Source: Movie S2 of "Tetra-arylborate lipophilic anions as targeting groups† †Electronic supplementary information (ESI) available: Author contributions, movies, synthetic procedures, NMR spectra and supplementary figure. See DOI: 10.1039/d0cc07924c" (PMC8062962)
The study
The authors make conjugates of tetraphenylborate (TPB), a negatively charged but membrane-permeant lipophilic anion, and test how they behave in artificial membranes, in inverted mitochondrial membrane vesicles and in living cells.

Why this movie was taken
To follow a fluorescent TPB conjugate in live C2C12 cells (a mouse myoblast line) after it is added at 100 nM. Green is taken to be the probe itself, not a marker of any organelle; no organelle stain is mentioned in the caption. The probe is probably TPBBODIPY (Movie S2), but it could be TPBCoumarin (Movie S1); the file has no title label. Single panel, fluorescence imaging. The printed clock runs from about 43 s to 5 min 45 s, with usable frames roughly 10 s apart, although the Movie S2 caption says 5 s. That caption puts probe addition at 15 s, so the probe may already be present in the first usable frame. Scale bar 10 µm.

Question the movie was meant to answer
Does the probe's signal in or on the cells change over the minutes after addition, and if so, how fast, where and in what pattern?

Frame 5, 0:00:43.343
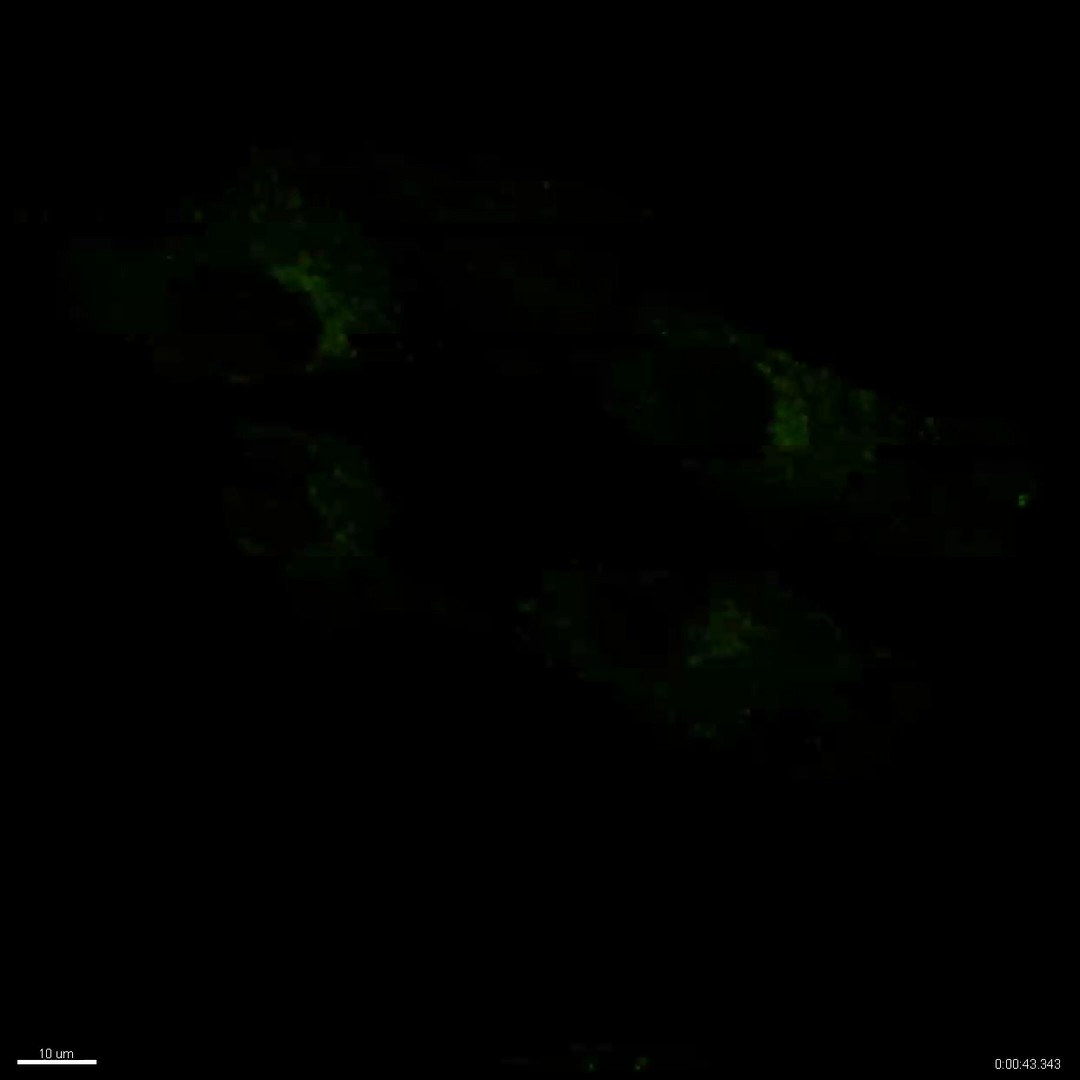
These C2C12 myoblasts are meeting a lipophilic anion whose entry pits membrane affinity against voltage. Tetraphenylborate (TPB) spreads its negative charge over bulky phenyl groups, so in other membranes it binds just inside the lipid surface and crosses readily. Living cells keep their cytosol negative to the medium, and respiring mitochondria keep their matrix more negative still. Both potentials should oppose the anion's inward movement, the reverse of cationic dyes that collect in mitochondria, yet its lipophilicity can still load it into membranes. The experiment asks how quickly the conjugate reaches cell membranes, and which ones.

The cells were invisible at 0:00 and 0:11, before the stated addition at 15 s, and still at 0:22. At 43 s, four main cells give weak signal, strongest in a granular patch against one side of the nucleus. The rest of the cytoplasm is fainter, the nuclear areas are dark, and no continuous plasma-membrane outline stands out. If those dark frames were true exposures, the probe has crossed into internal membranes within about half a minute, and bright autofluorescence is unlikely. The one-sided patch would suit Golgi or clustered endosomes and lysosomes, though crowded ER or mitochondria could look similar without an organelle marker.

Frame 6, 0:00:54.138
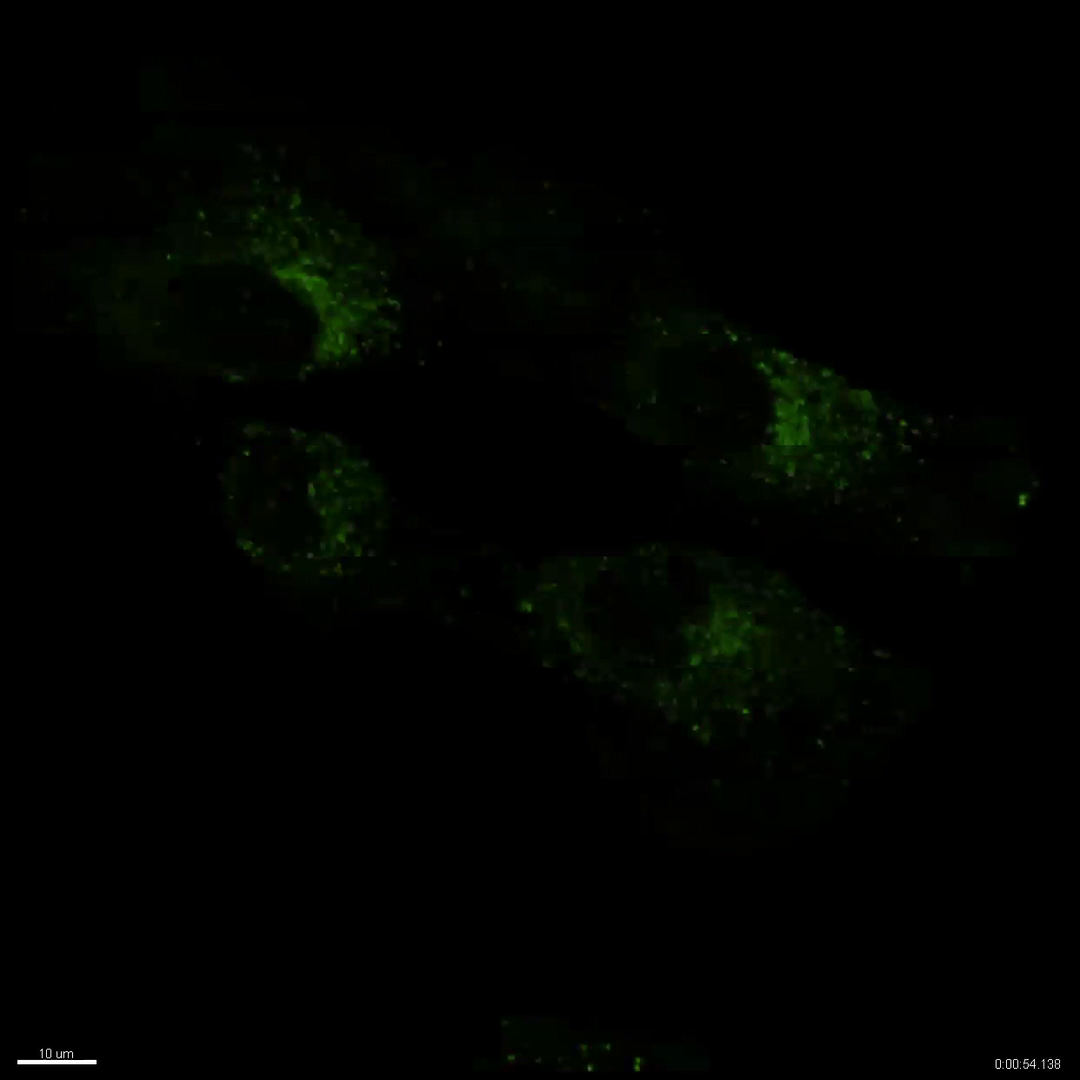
The myoblasts appear to be loading the lipophilic anion into their internal membranes within seconds. In about 11 s all four cells brighten, and the rise follows the pattern already present: the patch beside the nucleus stays strongest while scattered puncta emerge through the surrounding cytoplasm. This favours probe uptake over stable autofluorescence, although a small focus shift could add to it, and coarse video compression in the earlier frame makes the puncta's sharpening less reliable than the overall gain.

Endocytosis usually needs minutes to carry cargo to perinuclear compartments, so the probe more likely crosses the plasma membrane directly and redistributes among organelle membranes. The nuclear interiors, poor in membrane, stay dark, as expected for a membrane-bound dye. The plasma membrane still shows no continuous outline, so it probably passes the probe inward rather than holding most of it. Golgi and endolysosomes still fit the patch and puncta, but remain unproven.

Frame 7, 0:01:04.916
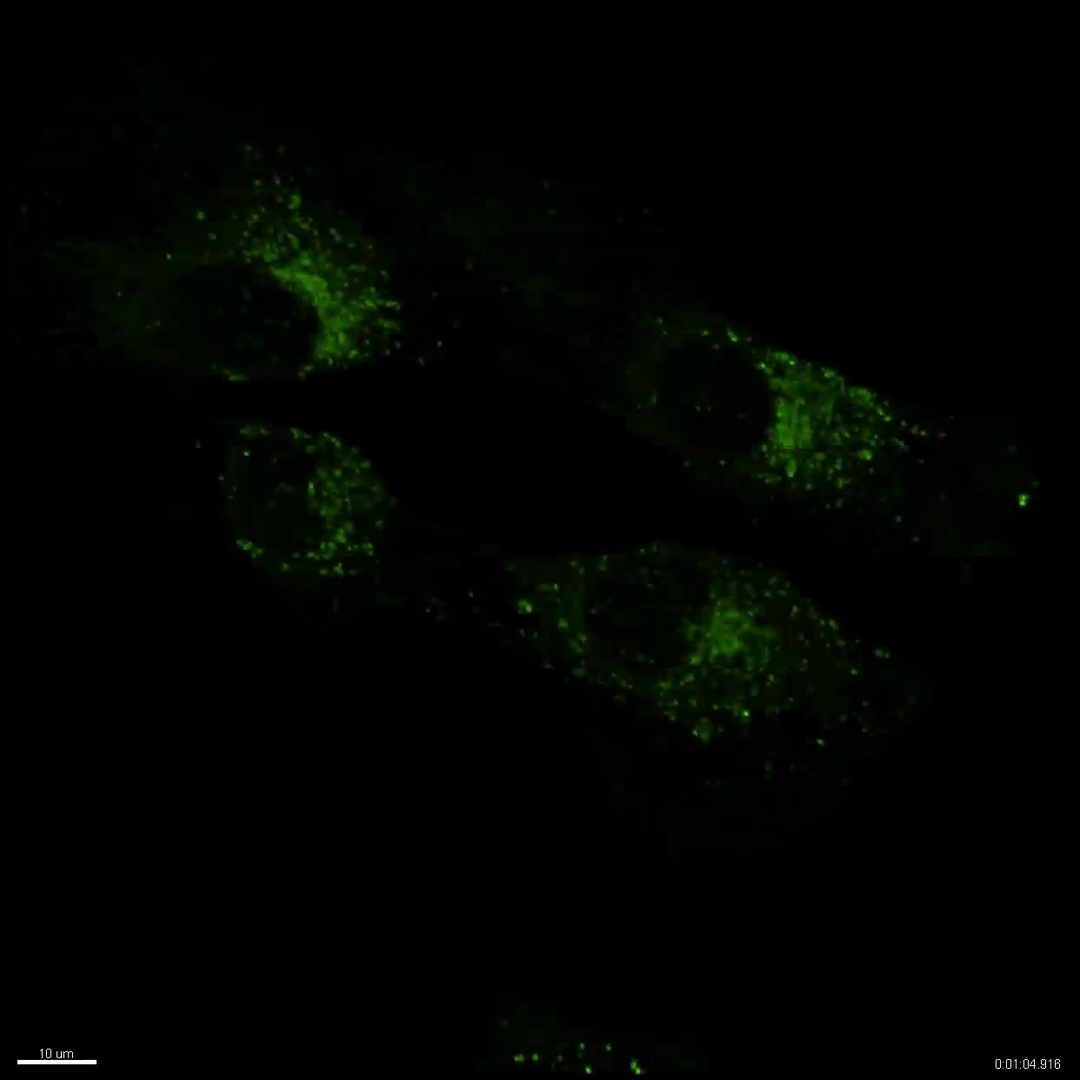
The myoblasts now hold the probe in many discrete small compartments as well as in the membranes beside the nucleus. Over these 11 s the puncta become brighter and more distinct in all four cells, including toward the cell edges, while the juxtanuclear patch gains less, roughly a third. Many puncta keep their places, which suggests that existing organelles are filling rather than a wave of vesicles moving inward. Video compression could sharpen dots, but it would not by itself add a third to the light averaged over each patch, so most of this rise probably is uptake.

Separate dots, rather than the threads mitochondria often form in myoblasts, fit endosomes or lysosomes better. In other work, proton pumping into lysosomes builds a voltage that opposes further proton entry (PMC10216561); a lumen left positive to the cytosol would draw an anion in, whereas the mitochondrial matrix would repel it. Lipid droplets remain possible for a lipophilic dye. The nuclear interiors stay largely dark, and there is still no continuous plasma-membrane outline.

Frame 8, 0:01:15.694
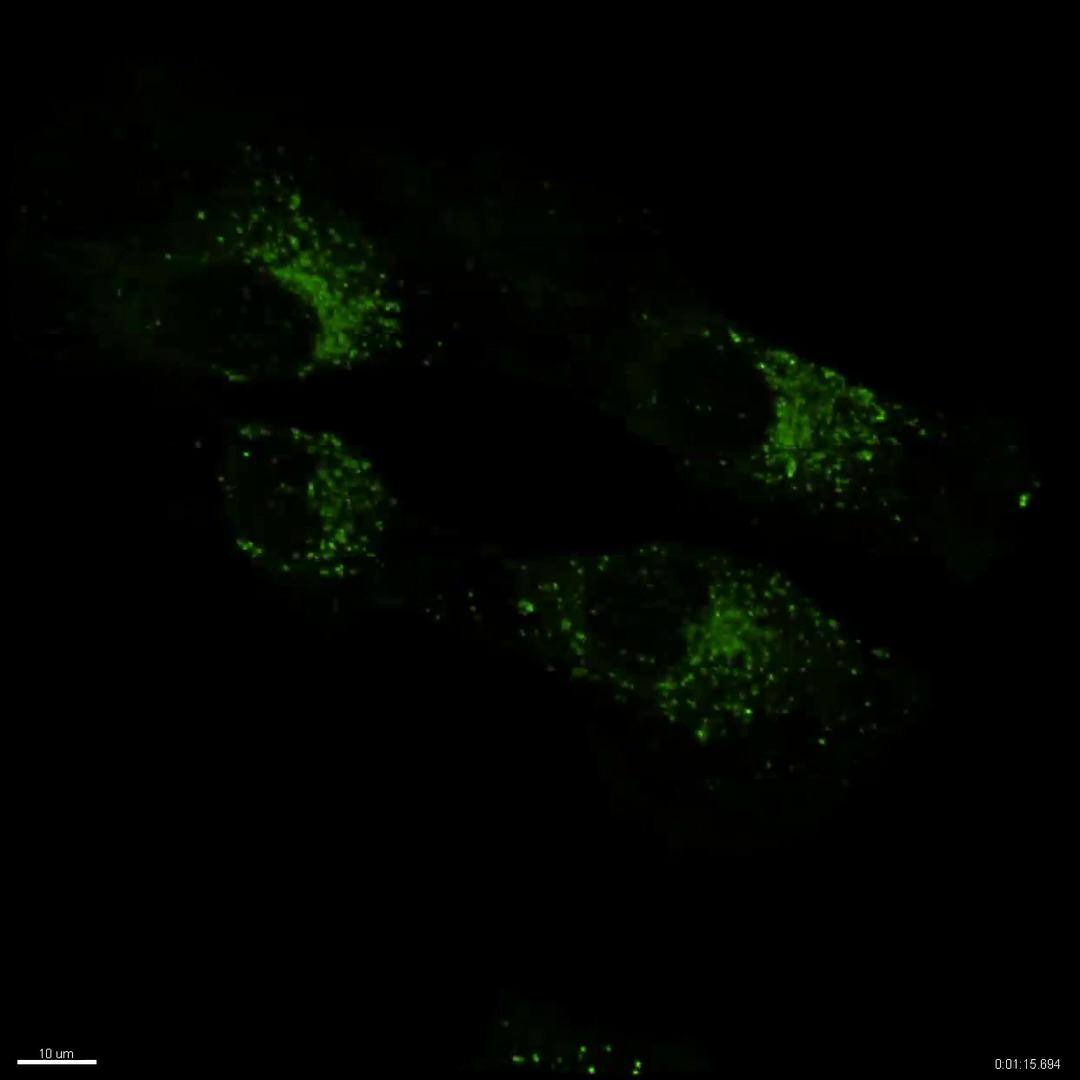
The myoblasts are still loading the same compartments about a minute after the stated addition time, but more slowly. Puncta in all four cells become brighter and crisper, and the patches beside the nuclei gain a further 12-21%, after roughly a third in the previous 11 s; the nuclear interiors stay dark. Compression could account for some of this smaller gain, but the successive shrinking of the steps in every cell looks like an uptake curve levelling off.

The probe may be nearing a balance between the medium and the internal membranes, or 100 nM may supply too little to keep filling them quickly. A compressor lagging behind a faster, earlier rise would give a similar curve, so the plateau could have been reached sooner than it appears.

Most puncta hold their positions, while a few in the thin process between the two lower cells shift or newly appear. Small vesicles moving in or out of focus could explain this, but there is no coordinated flow toward the nucleus, so bulk endocytic delivery remains unsupported.

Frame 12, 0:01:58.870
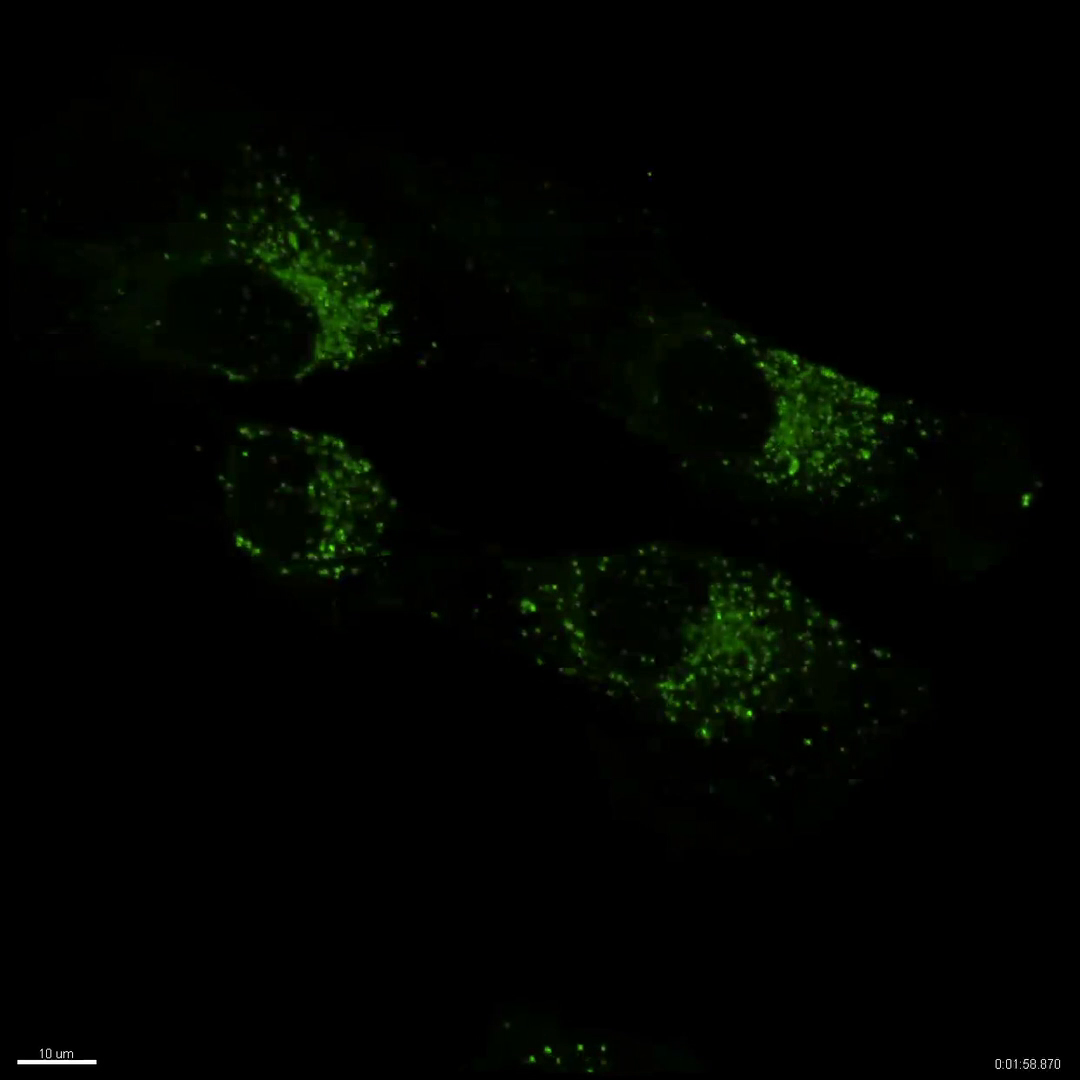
The myoblasts now seem close to a steady distribution of the probe, with the same organelles holding it two minutes into the recording. The juxtanuclear patches gain only a few percent after 1:16, up to about 15% in the small cell, and almost all of that comes by 1:37. More puncta gradually stand out, even within patches that earlier looked smoother; their sharpening without a matching rise in patch signal is probably compression catching up. The levelling supports the slowdown seen earlier, and suggests that net loading of these compartments takes about a minute after addition.

Most puncta keep their neighbourhoods while making small shifts, as expected of organelles held on the cytoskeleton with short motor-driven excursions. In the partly visible fifth cell, the cluster rearranges over a few micrometres, which suits mobile endosomes or lysosomes, although individual vesicles cannot be followed with certainty. The probe has spread into neither a bright mitochondrial network nor the nuclear interiors, and no plasma-membrane outline has appeared, so the cells show no obvious late redistribution.

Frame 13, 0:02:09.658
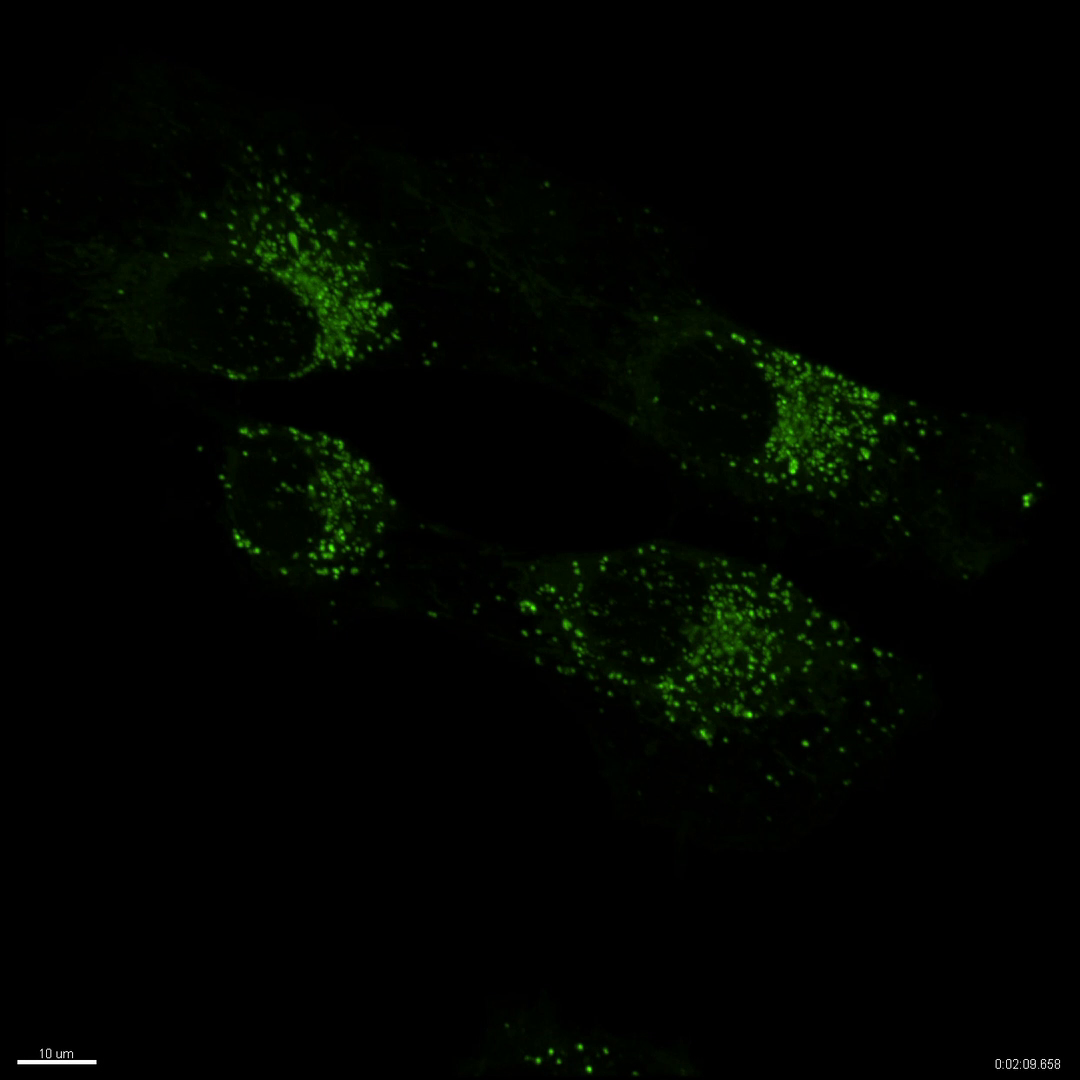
The myoblasts show no clear new uptake over these 11 s. Every cell sharpens at once while most puncta keep their places, so this is probably a compression refresh, and the cleaner view mainly tells us where the probe already was. Much of the signal sits in numerous small, rounded compartments, crowded beside the nucleus and sparser toward the cell edges. That distribution suits late endosomes and lysosomes, which in other cells are carried toward the cell centre by dynein (PMC9452499); lipid droplets remain possible.

In the lower large cell, a dimmer, ribbon-like haze lies among the juxtanuclear puncta, perhaps Golgi membrane or out-of-focus vesicles. Puncta over the nuclear areas probably lie in the thin cytoplasm above or below the nuclei. Very faint threads and a finely mottled band also appear, in the thin sheet between the two upper cells and around the right-hand cell's nucleus. They could be weakly labelled mitochondria or ER, so mitochondria are not necessarily unlabelled, only far dimmer than the puncta.

The refresh raises the light averaged over the juxtanuclear patches by less than a tenth, against the several-fold rise between 0:43 and 1:16, so that early brightening still stands as probable uptake.

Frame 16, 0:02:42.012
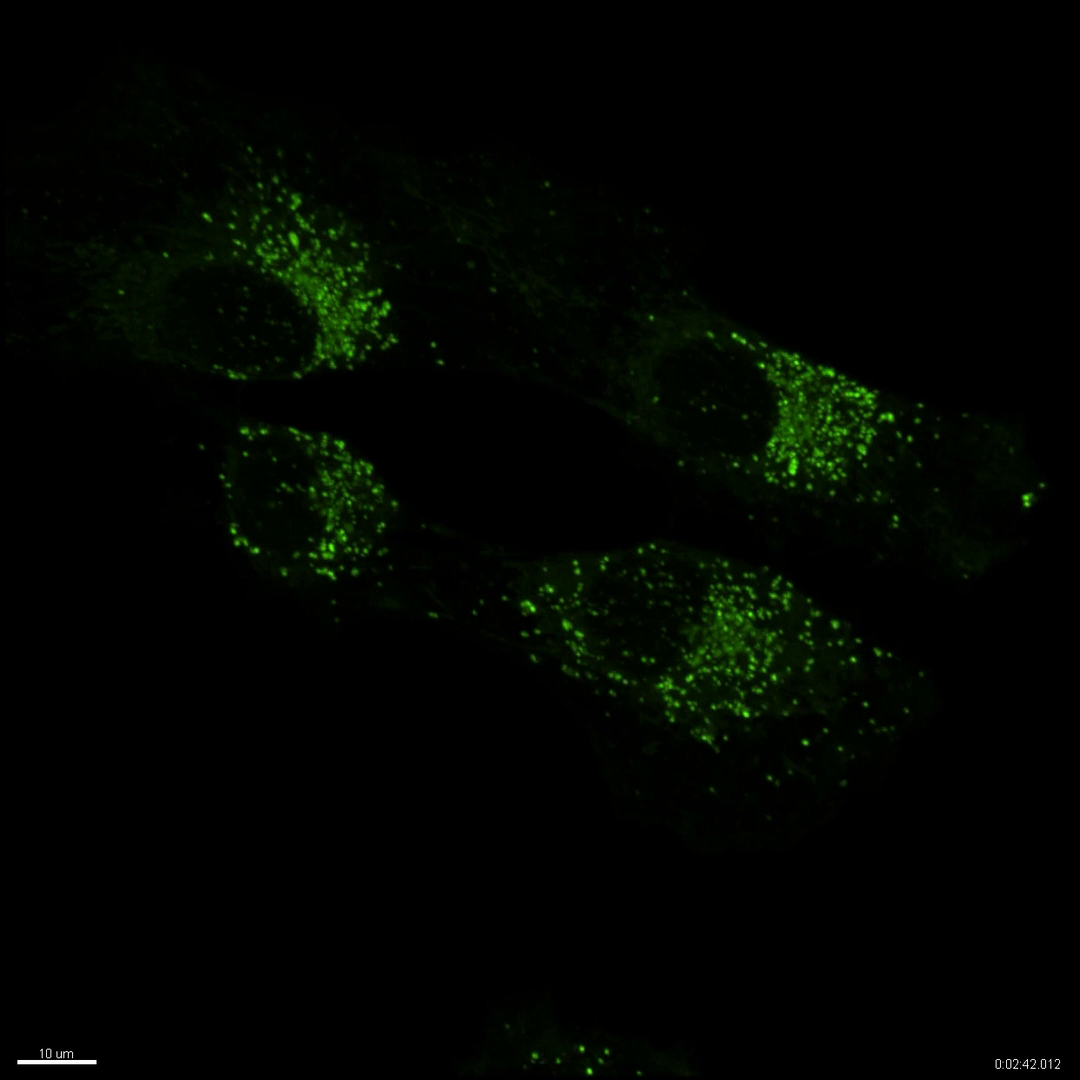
The myoblasts hold the probe in a stable distribution over these 32 s. Each cell keeps its dense cluster of puncta beside the nucleus and its sparser peripheral ones, and individual puncta keep their brightness to within a few percent, with no spread into the nuclear interiors or a bright mitochondrial network. Entry and loss are therefore probably near balance, and puncta that do not fade over half a minute show that bleaching is slow at this illumination.

The compartments themselves remain mobile. Crowded juxtanuclear puncta mostly keep their neighbours, while some sparse ones reposition, including one of a pair beyond the upper-left cell's cluster, which ends roughly 1.7 µm away if it is the same organelle. Puncta in the partly visible fifth cell also rearrange. Motors in other cells can carry endosomes that far in a few seconds, so such small net shifts suggest mostly tethered or pausing organelles with brief runs. Without a common direction, these movements redistribute labelled compartments locally rather than delivering a new load to the perinuclear cluster.

